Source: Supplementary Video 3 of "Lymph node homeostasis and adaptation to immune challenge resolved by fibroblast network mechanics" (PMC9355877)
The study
The authors use laser cutting, imaging and flow cytometry in mice to study the mechanics of the fibroblastic reticular cell (FRC) network of lymph nodes, before and after immunization with ovalbumin in incomplete Freund's adjuvant.

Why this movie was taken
It is the day 0 (steady state, before immunization) example in a series of laser ablations at days 0, 3 and 5. It shows a live 200 µm slice of mouse lymph node, kept ex vivo at 37 °C. Green is membrane-targeted EGFP expressed from the Pdgfra locus (Pdgfra-mGFP-CreERT2 mice), which labels FRCs; T cells and matrix are not labelled. Single panel, single z-plane, multiphoton microscope. The yellow line labelled 1 marks the cut site, a short line drawn across a connection between FRCs, away from cell bodies; the pulsed 760 nm laser cut is made 1 s after imaging began. About 25 s in total, 50 frames, about 0.52 s per frame; no clock is printed. Scale bar 10 µm.

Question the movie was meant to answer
How, if at all, does the FRC network near the cut site change in position or shape after laser ablation, and over what time?

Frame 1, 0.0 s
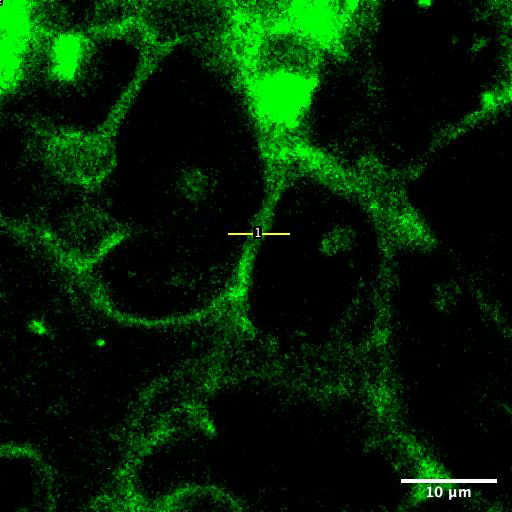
Fibroblastic reticular cells (FRCs) build the scaffold of the lymph node, joining their processes into a continuous three-dimensional mesh. Membrane GFP driven from the Pdgfra locus outlines that mesh here: branched processes, some only about 2 µm thick, meet at thicker junctions and enclose gaps roughly 10–30 µm across. The gaps look empty only because their occupants are unlabelled; in living nodes they are packed with lymphocytes, mainly T cells in the T zone, which crawl along the FRCs. The network is also known to ensheathe collagen-rich conduits and to contract through actomyosin, so cells, matrix and packed lymphocytes could all carry load. The very bright bodies are probably FRC somata or thick membrane seen through the optical section, though autofluorescent cells are possible.

The network is at steady state and uncut. The targeted process still runs unbroken between a junction beside a bright body and a lower branch point, where a curved process joins it. Its shape alone cannot reveal tension. Cutting it in one second's time tests this: if the process is under tension, its ends and attached junctions should recoil, with initial speed reflecting tension relative to viscous drag; if it is slack, they should barely move.

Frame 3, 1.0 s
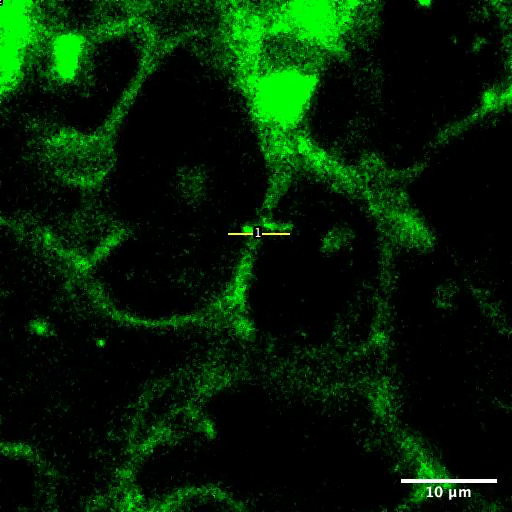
The FRC process has just been cut, and the FRCs on either side of the cut are already recoiling. Within a single frame interval of about 0.5 s, the lower margin of the bright FRC region at the upper junction has moved about 0.35 µm away from the cut, and the base of the process below it about 0.25 µm the other way. Before the cut these regions shifted by no more than about 0.1 µm, and labelled cells not attached to this link stay still. Opposite movement on the two sides is what release of stored tension predicts, and it means the attached regions separate at roughly 1 µm/s or more at the start. The lower side alone is closer to the noise.

A bright streak has appeared along the cut line, brighter than the process was and running past both its edges into unlabelled space. It is probably fluorescent damaged material or light produced by the pulse, not new FRC membrane. The streak is already in two pieces, one beside the upper end and one beside the lower end. Just above it, the membrane-GFP signal has thinned and become patchy, which fits local disruption of the membrane and its underlying actomyosin cortex, although bleaching could look the same. The label hides part of the site, so severance is likely but not proven by this frame.

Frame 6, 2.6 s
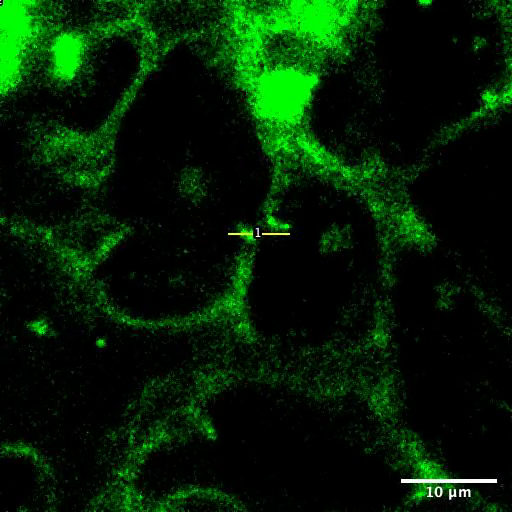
The cut FRC process is pulling apart, and the recoil has spread into the FRCs it was attached to. The bright FRC region at the upper junction now sits about 0.6 µm farther from the cut at its near edge and about 0.3 µm at its far edge. Because both edges shift the same way, this is movement and not dimming. On the other side, the lower process has retreated by a similar 0.6 µm, the branch point by about 0.4 µm, and the nearest part of the curved process by about 0.2 µm. Labelled cells outside this connected chain stay within about 0.1 µm.

Displacement is therefore largest beside the cut and fades along the connected strands, as expected if the process was carrying tension that its neighbours balanced. Movement is already slowing, which fits viscous drag from cytoplasm, matrix and packed lymphocytes.

The bright streak now forms two separate pieces: a hooked foot on the upper end and a blob on the lower end at the cut line. It has outlasted the pulse by over a second, so it is probably damaged, fluorescent material carried on the stumps. Part of the gap between the pieces is destroyed membrane, not recoil, and the label could still hide a bridging strand.

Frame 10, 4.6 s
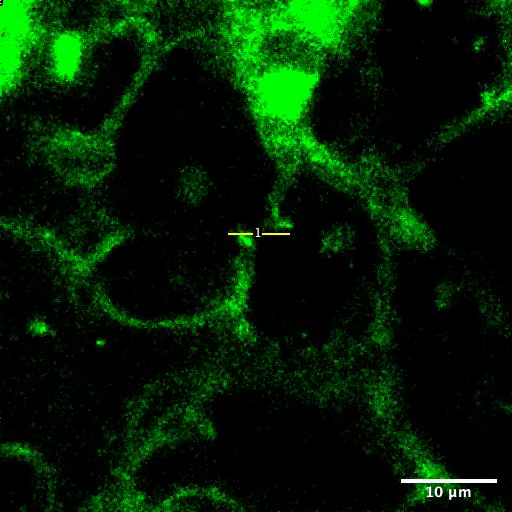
The FRCs either side of the cut keep recoiling, now more slowly. The bright region at the upper junction moves about another 0.2 µm away from the cut in 2 s, roughly 0.1 µm/s compared with at least 0.6 µm/s in the first half second, bringing its near edge to about 0.8 µm from where it began. The lower process retreats by a further 0.25–0.3 µm, and the lower stump's bright tip, which straddled the cut line, now sits mostly below it after moving 0.3–0.5 µm. A quick first movement followed by slow creep is typical of a viscoelastic strand releasing stored tension.

The connected mesh shares this movement: the strand leading from the upper junction has shifted about 0.4 µm, the branch point about 0.45 µm and the near part of the curved process about 0.3 µm, whereas the far part of the curved process has moved only about 0.1 µm.

The upper stump's foot has risen by only about 0.1 µm since 2.6 s, less than the junction above it, so the stump is being drawn out. Drag on its end, or a thin strand of matrix or membrane still holding it, could cause this lag. The visible tips lie about 2–3 µm apart diagonally, part of which is laser-destroyed or bleached membrane.

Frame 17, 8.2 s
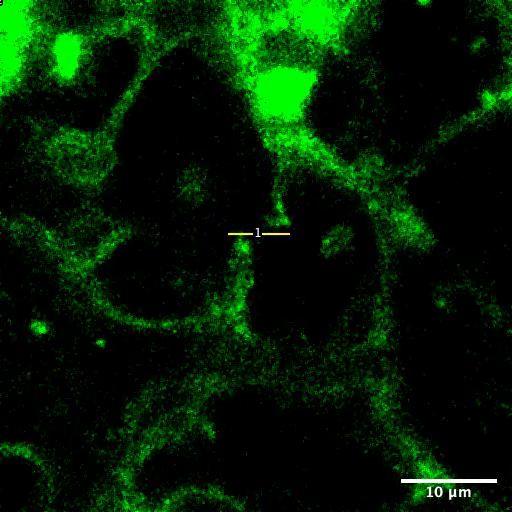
The cut FRC process and the regions it was attached to are still relaxing by slow creep. The lower stump's bright tip sinks steadily by about another 0.7 µm, near 0.2 µm/s, and the upper stump's foot lifts by roughly 0.2–0.3 µm after barely moving at first. The attached FRC regions creep the same way, but less: the upper junction and the branch point each shift by about 0.2 µm and the strand beside the junction by about 0.1 µm, bringing the total since the cut to about 1.0, 0.7 and 0.5 µm. Movement in opposite directions along the process, fading with distance from the cut, fits release of resting tension better than sideways settling of limp ends.

The two stumps change shape differently. The lower one becomes shorter, dimmer and broader, from about 1.5 µm to just over 2 µm, as a slackening strand might; the upper one narrows to about 0.7 µm. Laser-damaged membrane could also shrink or lose signal here, and a small change in focus could contribute.

Known FRC actomyosin contractility could supply the pull, with the cortex, matrix and packed lymphocytes probably damping it. No membrane bridge or regrowth appears in this plane, which strengthens the case for severance, although an out-of-plane or unlabelled matrix strand could persist.

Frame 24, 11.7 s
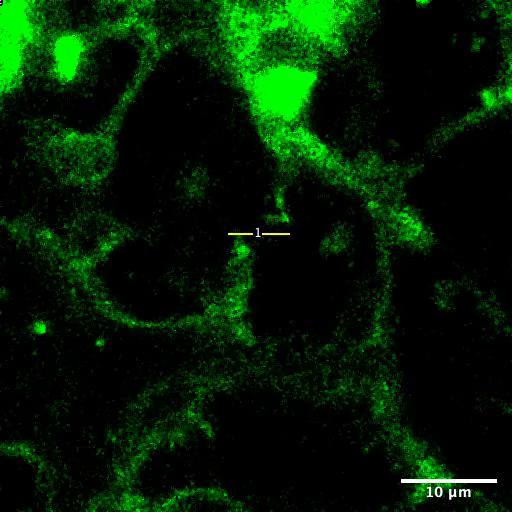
Recoil on both sides of the cut is slowing but not finished. The bright tip of the lower stump settles another 0.3–0.4 µm toward the branch point over 3.5 s, roughly 0.1 µm/s, compared with about 0.2 µm/s before. The foot of the upper stump keeps rising by a similar 0.3–0.4 µm, so both ends are still withdrawing. The upper junction adds only about 0.15 µm, and the branch point and the strand beside the junction less than 0.1 µm each, so more of the remaining movement is now in the stumps than in the FRC regions that anchor them.

Since the cut, the near edge of the upper junction has moved about 1.15 µm, and the branch point about 0.75 µm. A decelerating creep is what a viscoelastic network would do as a limited stored tension is used up against drag from cytoplasm, matrix and neighbouring cells. Slow shrinkage of damaged membrane could give a similar curve at the stumps, but less easily explains the shift of the junctions several micrometres away.

The foot's spur, which first pointed away from the lower stump, now extends mainly toward that stump's side. The ends neither reconnect nor visibly regrow in this plane. The mesh gives a little and then settles without collapsing, probably because the load passes to the remaining links.

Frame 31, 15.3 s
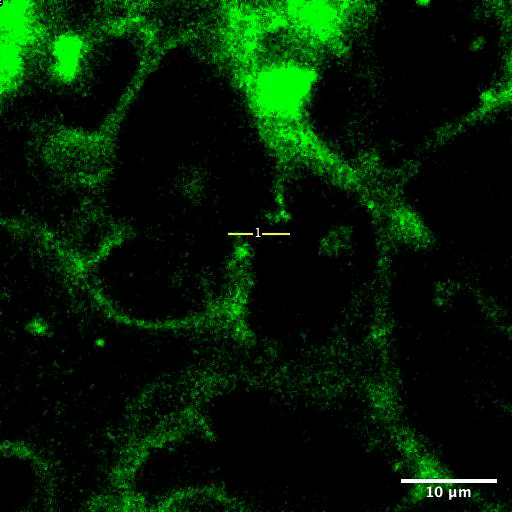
The recoil is nearly spent, with only slow creep left. The lower stump's bright tip moves no more than about 0.1–0.2 µm in 3.5 s, and the foot of the upper stump rises by about 0.2 µm, roughly 0.05 µm/s. The upper junction and the branch point each shift by less than 0.1 µm, which cannot be told from noise over this interval alone. By now the near edge of the junction has moved about 1.2 µm and the branch point about 0.8 µm since the cut, and roughly half of that came in the first 2–3 s after it.

This time course fits a limited stored tension running down against viscous drag until the elasticity of the stumps, the remaining links and their attachments balanced what was left. A steady new contraction would have kept the junctions moving at the same rate, so it looks unlikely; damage that shrank the stumps early and then stopped could still have added to the movement of the ends.

The nearest visible edges lie about 3 µm apart, with no reconnection in this plane, and no delayed collapse or contraction spreads through the visible mesh.

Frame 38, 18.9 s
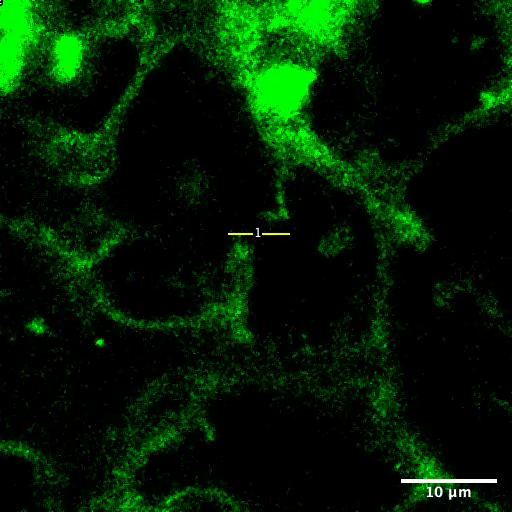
The network has almost reached its new resting shape, although the upper side of the cut still creeps. The foot of the upper stump rises by about another 0.2 µm over 3.5 s, while the lower stump's bright tip moves about 0.15 µm, close to jitter. The near edge of the upper junction gains at most 0.1 µm, reaching about 1.3 µm from where it began, and the branch point does not measurably move. The foot's spur varies in length from frame to frame but now consistently points toward the lower stump's side. The lower tip dims in the last frame, which shows neither regrowth nor renewed retraction.

A displacement that slows toward a limit strengthens the reading of a finite release of stored tension. The injury has not set off a visible second pull by neighbouring FRCs: beyond the small shift they made as the link recoiled, they stay where they settled. Actomyosin remodelling or membrane repair may need minutes, so their absence here says little about later healing. The final displacement does not measure tension by itself; early recoil speed, compared with days 3 and 5, is the more useful readout.

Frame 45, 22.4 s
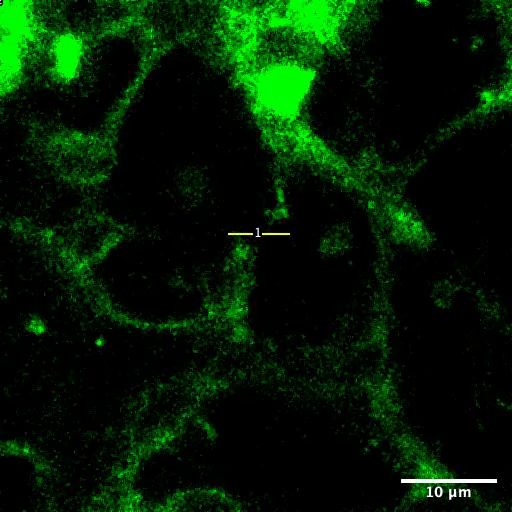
The severed FRC process is close to rest, about 21 s after the cut. The lower stump's tip and the branch point move by less than 0.1 µm, and the foot of the upper stump and the edge of the junction by about 0.1 µm at most, all within jitter for this interval. The foot looks more compact in the latest frame, but it has varied throughout, so this is not evidence of membrane rounding or resealing.

Adding up the earlier steps, the lower stump's tip withdrew about 2.4 µm and the upper foot about 1.3–1.4 µm. The regions they hang from moved as well: about 1.4 µm at the near edge of the upper junction, 0.9 µm at the branch point and 0.8 µm along the strand beside the junction, but only 0.5 µm in the near part of the curved process and 0.1 µm in its far part. The tension was therefore carried through a short stretch of connected FRCs on both sides, not by this link alone, and the movement died away within about 10–15 µm. Matrix, other processes and packed lymphocytes probably hold the rest in place.

The absolute tension stays unknown: drag was not measured, laser damage may have contributed to early shortening, and slicing the node may already have relieved some of the tension present in the intact organ.

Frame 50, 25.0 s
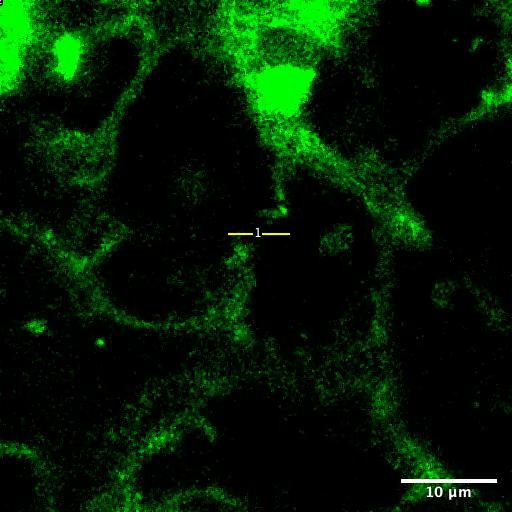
The severed FRC process ends the movie with its recoil almost complete, 24 s after the cut. The lower stump's tip and the upper stump's foot each move by only about 0.1 µm since 22.4 s, and the junction and branch point do not measurably move. The ends neither rejoin nor visibly regrow in this plane.

At steady state, then, loss of one link makes the FRCs on both sides recoil: quickly in the first half second, then in a decelerating creep that is about 80% complete within roughly 10 s of the cut and fades over the following 10 s or more. The upper junction and the lower branch point take part, while cells not joined to this link stay still and the mesh keeps its layout. The link therefore carried resting tension. FRC actomyosin is its probable source (in other work, podoplanin promotes FRC contractility [PMC6899512]), with matrix and packed lymphocytes damping the movement and the remaining connections stabilising the scaffold.

One cut in one plane cannot separate tension from drag, or exclude a contribution from laser damage; replicate early recoil speeds at days 0, 3 and 5 are needed to test whether immunization changes the tension.

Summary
FRCs link their processes into a contractile mesh around matrix conduits, with unlabelled lymphocytes filling the gaps. The targeted process is intact at 0 s and cut at about 1 s. In that same frame, the FRC regions on either side have already moved apart by about 0.6 µm, much more than the jitter before the cut. Movement then slows: about half the junction displacement is complete 2–3 s after the cut and about 80% by 8–12 s on the movie clock. The upper stump's foot creeps on to the end.

By 25 s the near edge of the bright FRC region at the upper junction has moved about 1.4 µm and its far edge 0.8 µm. On the lower side the stump's tip has moved about 2.5 µm, the branch point 0.9 µm, the near part of the curved process 0.5 µm and its far part only 0.1 µm. Labelled cells outside this chain stay within about 0.1 µm, so this is not drift. The ends do not rejoin, and the wider mesh keeps its layout. This fits resting tension shared by connected FRCs, damped by cytoplasm, matrix and packed cells.

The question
After ablation, the FRC ends and the junctions attached to them recoil in opposite directions, quickly at first (at least 1 µm/s between the two sides) and then in a decelerating creep over 10–20 s. Movement fades with distance and is small beyond about 10–15 µm. The vertical distance between the centres of the two bright stump ends grows from about 1.4 µm at 2.6 s to 4.5 µm at 25 s; the clear gap ends near 3 µm.

The movie shows clearly that the link and its neighbours recoil, and so supports tension at steady state. It does not show how much: drag, laser damage and out-of-plane motion are unmeasured, and another day 0 cut from the same study recoils visibly further. In a separate in vivo study, cutting T-zone reticular strands also caused immediate recoil and then repositioning of the adjacent network, and the inferred tension nearly doubled at days 4 and 8 of inflammation [PMC9355878]. One day 0 cut cannot test that here. The 0.5, 1.0, 2.6 and 25.0 s frames best show the recoil.

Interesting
1. The two stumps deform differently. The lower one shortens, dims and broadens from about 1.5 to 2.2 µm, while the upper one narrows to about 0.7 µm; its foot lags slightly behind the junction at first, then goes on rising after the junction slows. A residual tether, different matrix content or uneven laser damage could explain this. Moderate confidence, because focus could alter widths; test with 3D tracking, collagen labelling, repeated cuts and myosin inhibition.

2. The bright stump ends are probably the two halves of the laser streak, carried apart by the recoil. The upper foot's spur points away from the lower stump at 2.6 s, then switches gradually, pointing mainly toward the lower stump's side from about 12 s onward. It could be damaged membrane turning as the stump pulls away, or a tether to unlabelled matrix or a lymphocyte. Moderate confidence in the switch, low in its cause; test with matrix and T cell labels, and a membrane-integrity dye.

3. Dim, rounded patches 3–4 µm wide sit inside the gaps and barely move, even beside the cut; one looks ring-like at 25.0 s. They may be FRC processes in cross-section, or autofluorescent or debris-containing cells. Their stillness suggests that the recoil follows connected strands instead of carrying the gap contents along. The patches are clear, their identity uncertain; test with z-stacks, spectral imaging and cell-type markers.

